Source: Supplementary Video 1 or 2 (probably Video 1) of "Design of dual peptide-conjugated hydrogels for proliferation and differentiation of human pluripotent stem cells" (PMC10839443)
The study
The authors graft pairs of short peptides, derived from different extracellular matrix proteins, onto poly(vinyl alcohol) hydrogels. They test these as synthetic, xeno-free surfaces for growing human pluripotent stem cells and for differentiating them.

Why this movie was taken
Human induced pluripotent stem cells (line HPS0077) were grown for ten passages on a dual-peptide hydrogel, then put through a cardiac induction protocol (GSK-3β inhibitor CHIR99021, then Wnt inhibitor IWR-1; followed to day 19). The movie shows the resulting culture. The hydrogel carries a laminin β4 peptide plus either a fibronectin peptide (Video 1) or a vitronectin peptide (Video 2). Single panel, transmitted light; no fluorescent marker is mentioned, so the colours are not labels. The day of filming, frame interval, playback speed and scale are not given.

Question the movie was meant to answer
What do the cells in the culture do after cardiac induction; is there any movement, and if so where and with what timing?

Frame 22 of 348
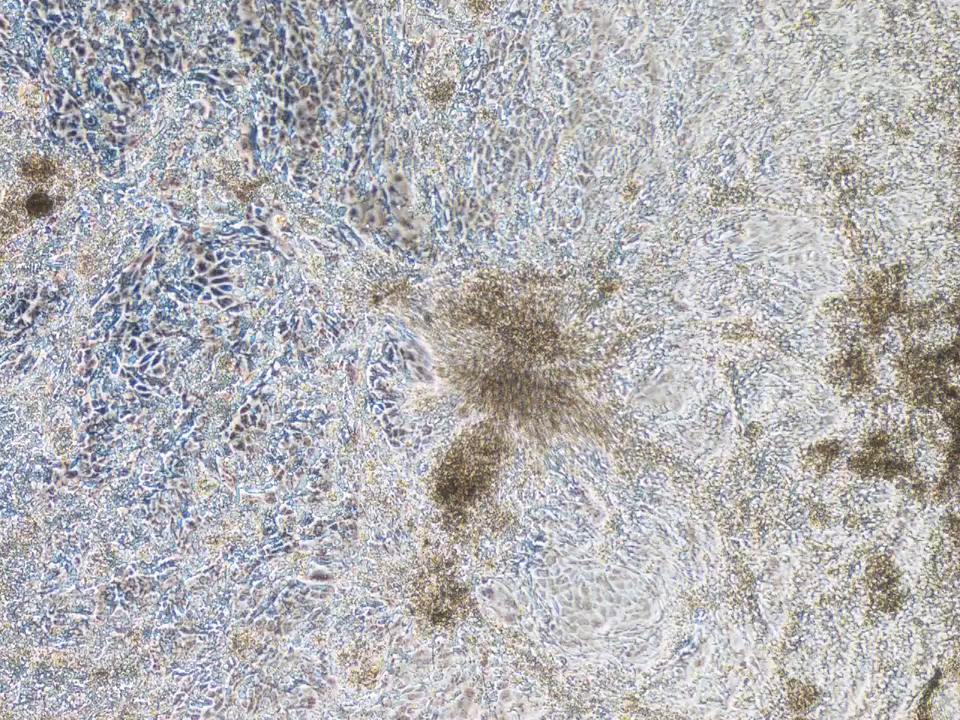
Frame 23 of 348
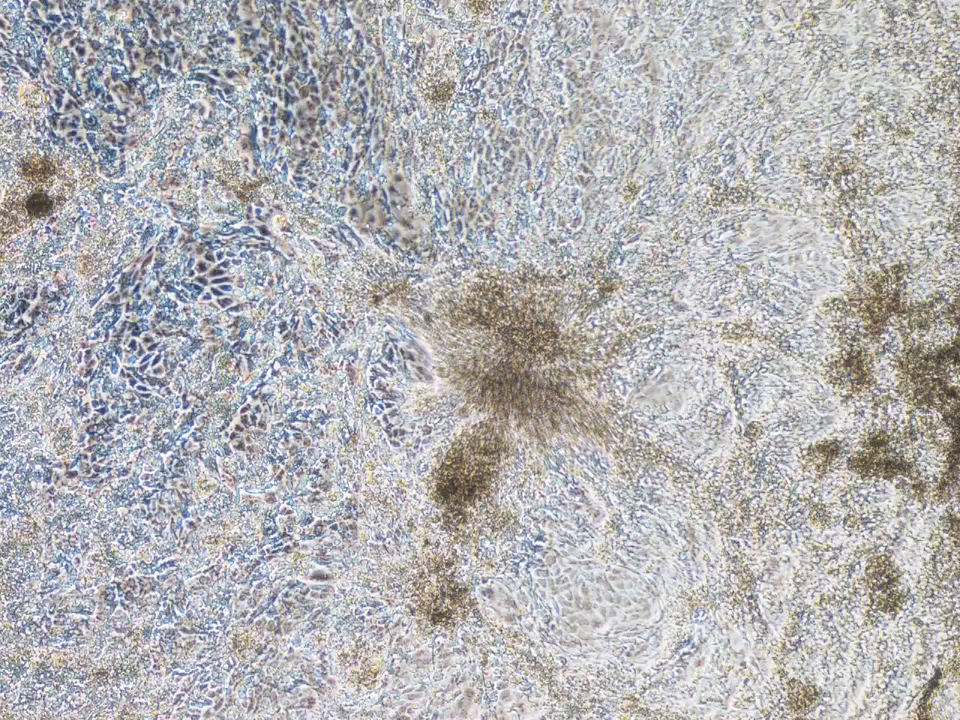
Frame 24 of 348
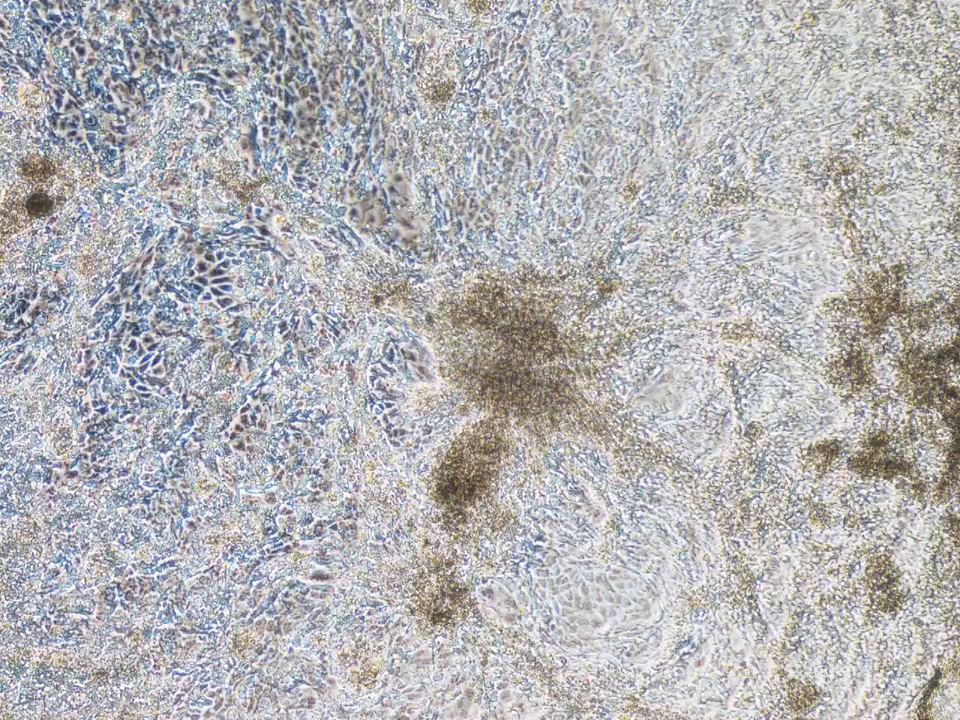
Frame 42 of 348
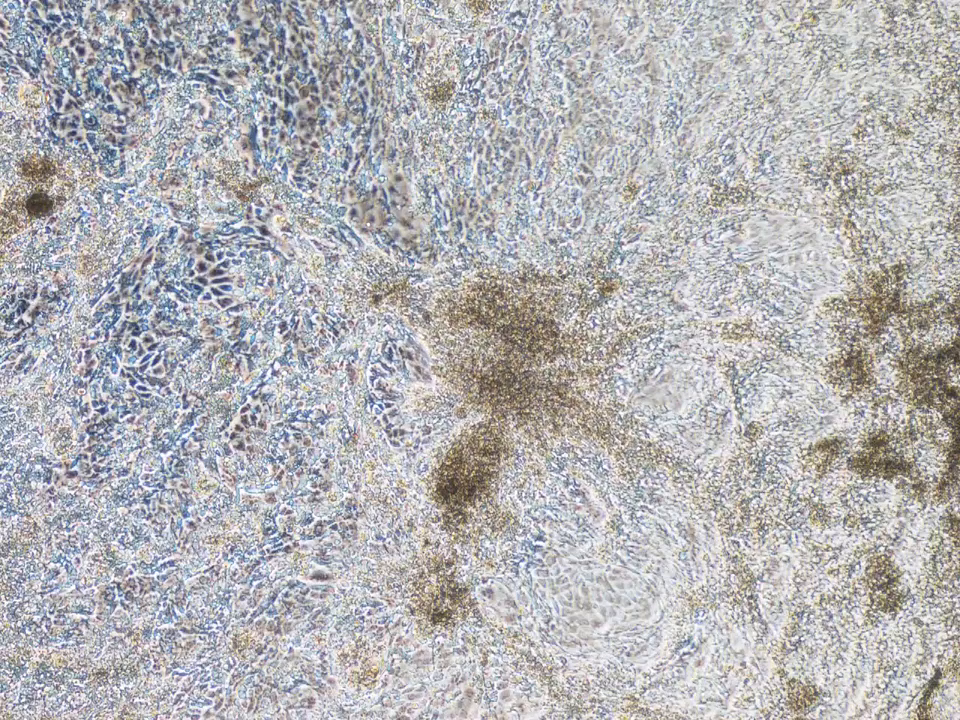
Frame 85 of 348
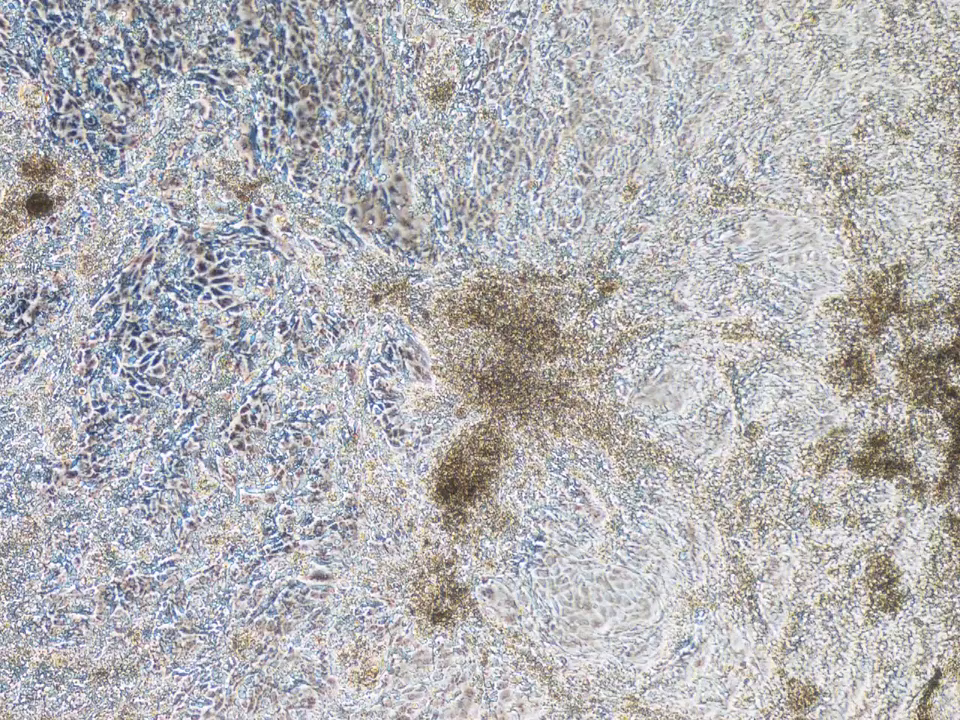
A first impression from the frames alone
A faint focus contracts just before the mound in all four beats. The notes' motion readings show the junction cells converging at about frames 15-17, 107, 195 and 289. The mound follows at about 21, 110, 198 and 291. The junction moves only about a tenth as far as the mound and partly away from it, so mound traction alone does not explain it. In cardiac tissue a small leading group can drive a larger mass through gap junctions. It may therefore be the pacemaker, or sit on the path from one. It could also share excitation with the mound and simply move sooner under less load. The lead is not legible in the contact sheets and rests on frame-by-frame comparison.

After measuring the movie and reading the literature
A faint cell patch moves before the mound
In one dish of lab-grown human heart cells, a small patch beside the big beating mound is seen to start moving just before most of the mound in all 12 filmed beats, but video compression blurs the timing and only 4 of the 12 prove the order beyond it.

What cannot be tested comes first. There is no voltage or calcium signal, no strand cut and no uncompressed file, so nothing here shows which cells are excited first. Compression also blurs timing: frames change in groups of four or five, and early frames of a group borrow from its end.

Within those limits the first reader's motion is there. In one dish of stem-cell-derived heart cells, a patch at (752,488), right of the mound, draws together before most of the mound moves in 4 of 4 beats. Inward flux is 0.11-0.15 px against at most 0.009 px at 239 static sites, and the pattern repeats between beats (0.72-0.83). The patch's near side moves away from the mound, which argues against simple traction.

The paper's other video shows the same mound at 2.5 times the magnification, although the two videos are titled as different hydrogels. There, tissue beside the patch moves toward it by 0.22-0.34 px before most of the mound in 8 of 8 beats, then is dragged back. The same corner reaches at most 0.133 px in quiet periods, though bottom-edge windows also show up to 0.18 px before beats.

Only 4 of 12 beats keep this order across a compression-group boundary: main beat 1 and the beats at 168, 239 and 460 in the magnified movie, the first of these barely. In the other 8 the exact order is unresolved. In main beat 2 the lower mound is already moving when the patch is at about 40% of its peak, and in the magnified beats 97 and 309 both jump in one frame. In none of the 12 does the mound start first.

The mound begins to contract low down in 12 of 12 beats. I first read this as entry from the patch's side. Measured, the start lies mostly below the later centre, and to its left in the main movie, so it does not point at the patch. That claim is withdrawn.

A real mechanical lead is about 90% likely. That the patch lies nearer the beat's source than the mound is about 50%; that it is the pacemaker, about 20%. Common excitation with a later visible start in the heavier mound remains a serious rival, since contraction order need not follow electrical order in such cultures (PMC7511828).

The paper reports only beating after day 11; Fig. 8, the graphical abstract and the supplement text give no motion timing. This is an unreported case of a known kind, from one site in one dish.

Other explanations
1) Compression copying later content into earlier frames. For: group structure; 8 of 12 beats cannot be separated from it. Against: 4 of 12 beats hold across a group boundary, one of them barely. About 8% as the whole explanation; it very likely lengthens the stated leads.
2) Passive pull by the mound. Against: the motion converges, partly away from the mound, before mound inflow. For: in main beat 2 the lower mound is already moving at frame 110. About 3%.
3) Common excitation, with the patch moving sooner under less load or with faster excitation-contraction coupling. For: near-simultaneous starts in main beat 2 and mmc3 97 and 309; the mound's starting point is not aimed at the patch in the main movie; PMC7511828 finds that mechanical order need not follow electrical order. Against: nothing decisive. About 40%.
4) A source out of view, with the patch only a relay. For: weak early motion also at about x=800-870. Against: that region's templates do not agree between beats. About 30%; the patch would still be nearer the source than the mound.
5) Drift or focus. Against: static controls near zero. Under 2%.

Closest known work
Nearest: PMC7511828 (passages opened). hiPSC-cardiomyocyte sheets with field potential plus motion vectors: excitation spread from one region, spontaneous contraction began at several sites, and mechanical order did not necessarily follow electrical order. Same: label-free motion mapping of onset order. Left as new: a small remote patch moving before a much larger mound at one stable site, in one self-organised culture.
PMC9299844 (passages opened): on rigid surfaces some cells shorten while neighbours stretch, with delayed multiphasic motion. Same: local shortening with stretch of neighbours. Differs: uniform action potentials; no patch-then-mound order.
PMC6610482 (passages opened): hiPSC atrial-like cells on a narrow-to-wide pattern, with conduction delay and block at fast pacing. Same: narrow tissue joined to wide. Differs: optical mapping of excitation.
PMC9541716 (passages opened): the excitation origin in murine monolayers changes often. Differs: one leading site over 12 filmed beats here.
PMC4585316 (search listing only): slow conduction in mixed stem-cell-derived strands.

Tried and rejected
- Mound entered from the side facing the patch: claimed in my first draft, tested in a check, not supported (starts low in the mound, and left of its later centre in the main movie). Withdrawn.
- Frame 541 as a group-closing frame and 110 as a clean lead: both withdrawn after a check.
- "Other edges at or below 0.044 px": this was x motion in four windows only; bottom-edge windows reach 0.18 px.
- Distant dense area (x 790-890, y 380-470) as a leader: templates disagree between beats (-0.43 to 0.09).
- Linear divergence of the junction field: the left arm is later dragged to the mound, so inward flux was used.
- Automatic onset at 298 in mmc3: false; corrected to 309.
- Conduction speed: not computed, as frame interval and scale are not given.

